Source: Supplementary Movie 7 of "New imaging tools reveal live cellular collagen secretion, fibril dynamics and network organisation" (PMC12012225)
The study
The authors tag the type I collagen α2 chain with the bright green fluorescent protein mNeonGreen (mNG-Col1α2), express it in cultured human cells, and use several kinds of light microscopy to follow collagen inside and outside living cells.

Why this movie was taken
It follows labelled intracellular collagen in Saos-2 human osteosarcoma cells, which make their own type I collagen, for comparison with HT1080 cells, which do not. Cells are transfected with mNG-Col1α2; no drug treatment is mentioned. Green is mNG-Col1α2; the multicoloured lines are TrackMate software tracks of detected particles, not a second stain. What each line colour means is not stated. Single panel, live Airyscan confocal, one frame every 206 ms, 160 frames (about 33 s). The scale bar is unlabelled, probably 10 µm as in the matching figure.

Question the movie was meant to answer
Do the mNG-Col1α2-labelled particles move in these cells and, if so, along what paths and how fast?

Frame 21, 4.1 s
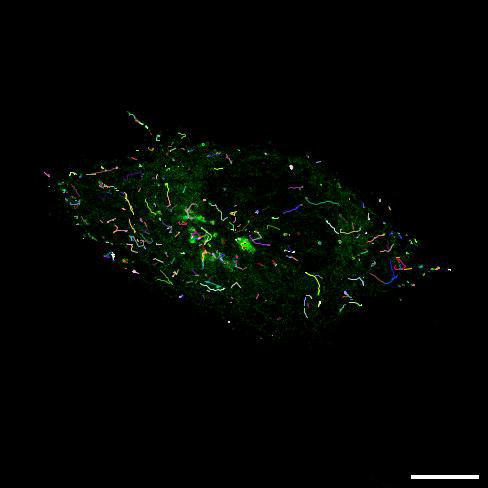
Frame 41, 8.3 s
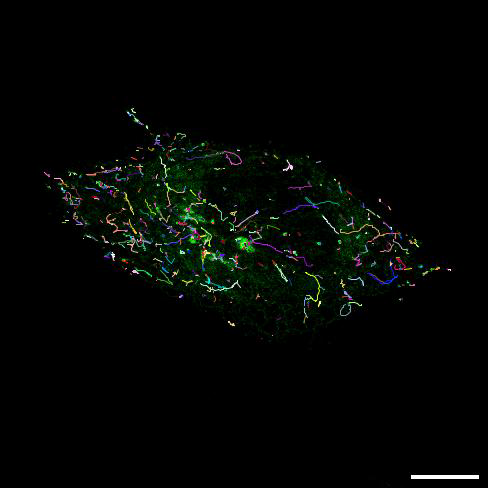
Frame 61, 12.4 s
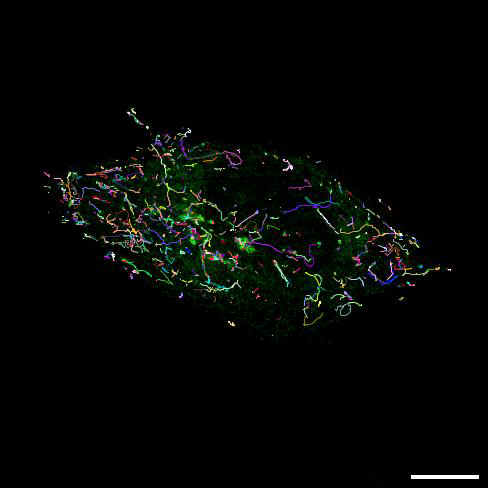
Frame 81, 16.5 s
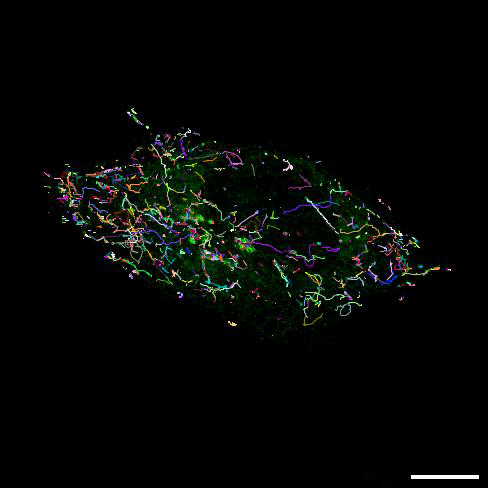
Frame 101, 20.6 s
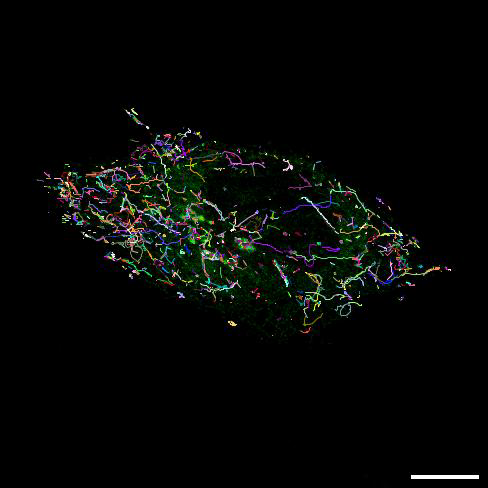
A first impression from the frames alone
A second, star-like hub of tracks in cytoplasm with no bright compartment. Seen: from about 4-9 s, short loops, kinked paths and several longer paths meet at one small patch. By 25 s lines leave it toward the upper margin, the tapered end, the lower margin and the Golgi. The first frame shows only ordinary puncta there. The notes discuss convergence only on the inner, nuclear side of the Golgi. Inference: the patch could be a microtubule-organising or crossing site, or an endosomal sorting area where carriers pause and change direction. In many cells the centrosome sits next to the Golgi, so a focus this far away would more likely be a microtubule intersection or sorting site. Crowded detections could also make false junctions.

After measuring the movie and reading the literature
Collagen carrier paths bunch at one off-Golgi patch
In the one bone-cancer cell filmed this way, paths of labelled collagen packets bunch at a patch of cytoplasm about 2 micrometres wide and 8 micrometres from the Golgi, modestly more than crowding predicts; what lies there is untested, though a crossing of microtubule tracks is the likeliest guess.

The tests that would say what this patch is, a microtubule, centrosome or endosome label in the same cell and re-linking with stricter distances, cannot be run here. What follows concerns one patch in one Saos-2 cell.

A concentration of collagen-carrier paths is there. At about x 132, y 234, 7.7 um from the nearest bright Golgi signal, overlay coverage at the 10-px scale is the highest in the cell from frame 45 onward. In frame 1 the patch has ordinary brightness and moderately high puncta density.

Because the overlay only accumulates, I rebuilt 1,083 strokes from newly drawn pixels. About 31 reach the patch, against 19-22 when strokes are shifted and rotated locally. Allowing for the search over the whole cell, p runs from 0.016 to 0.26. In frames 1-80 the patch leads, 20 strokes against 16 at the best other off-Golgi site (p about 0.01). In frames 81-160 it does not: 14 against 18, p about 0.98, and in frames 81-120 it ranks ninth. The tapered tip scores nearly as high overall (31 against 32). Fragments of one track were shuffled independently, so the null is somewhat lenient. Radial alignment ranks only twelfth, so 'star-like' overstates it.

Linking error alone is unlikely to be the whole cause: in the paper's track-free temporal projection of the same cell, paths of different times meet at the matching place. That panel is small and was judged by eye. Some square loops in the overlay do look like linking errors.

Of 16 long strokes, 5 run in, 6 out and 5 stay local, which fits a crossing better than a source or destination. The paper reports that these carriers use microtubules and stop with colchicine. A crossing of favoured microtubules is my inference, at about 50%; chance pile-up in a busy lobe is close behind at about 33%. A sorting site or displaced organising centre is possible, but nothing favours either. In another Saos-2 cell an off-Golgi track peak lay in tubulin-rich cytoplasm, weak support because thick regions have more of both.

Repetition is untested: the HT1080 cell is Golgi-centred, but the randomisation was not run on it.

The passages read do not discuss the patch, though Fig. 4A plots it unmarked. The nearest published result is PMC10645962, where crossing cargo paths and high cargo density coincide with imaged microtubule intersections; PMC6605799 shows carriers reusing particular microtubule tracks. What is left as new is only the cargo, in one unlabelled example.

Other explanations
1) Chance pile-up in a crowded lobe, amplified by cumulative drawing and linking errors (about 33%). For: cell-wide p up to 0.26 and 0.4-0.99 in the second half; unexceptional star shape; square, comb-like loops near (130,243) that look like tracker hopping; fragments of one track were shuffled independently, which makes the null too easy to beat. Against: first-half excess; Fig. 4A projection. 
2) Endosomal or recycling sorting site with dim membranes (about 10%, untested). For: short local strokes (5 of 16); exogenous collagen-I reaches Rab5 structures in fibroblasts (PMC11735028). Against: no bright structure in frame 1; the overlay hides later green. 
3) Displaced centrosome or other organising centre (about 7%, untested). For: paths leave in several directions; Golgi and centrosome separate in some cell-cycle phases (PMC7290758, abstract only). Against: weak radial alignment; no net flow, although two-way traffic does not exclude it.

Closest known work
Nearest: PMC10645962 (opened). Label-free cargo tracking; imaged microtubule intersections (COS-7) coincide with high cargo density and crossing trajectories, with temporary traffic jams at cytoskeletal intersections. Same: off-organelle sites where cargo paths cross. Differs: cargo unidentified, much longer recording, microtubules imaged. Left as new here: only that the cargo is labelled type I collagen, in one cell without a microtubule label. 
PMC6605799 (opened): post-Golgi carriers reuse particular microtubule tracks, and cargos including collagen X are secreted in hotspots near focal adhesions. Same: favoured tracks. Differs: hotspots are exit sites at the plasma membrane. 
PMC11735028 (opened): collagen-I in Rab5 structures and recycling; no track hub in the passages read. 
PMC7290758 (not opened; abstract): Golgi-centrosome separation.

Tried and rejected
Net source or sink: not supported, 5 inward and 6 outward of 16 long strokes. Distinctive radial star: rejected, twelfth among local peaks. Bright organelle in frame 1: rejected; later frames cannot be judged under the overlay. Repeated frames: none identical. Horizontal scan artefact: straight horizontal strokes are 84 of 1,083 overall and 2 of 31 at the patch, not enriched. Single lingering particle: unlikely, strokes reach the patch in 7 of 8 time bins. Positive control for the count: Golgi sites also score high. Not run: stricter linking (no coordinates), marker co-imaging, and the randomisation in HT1080.

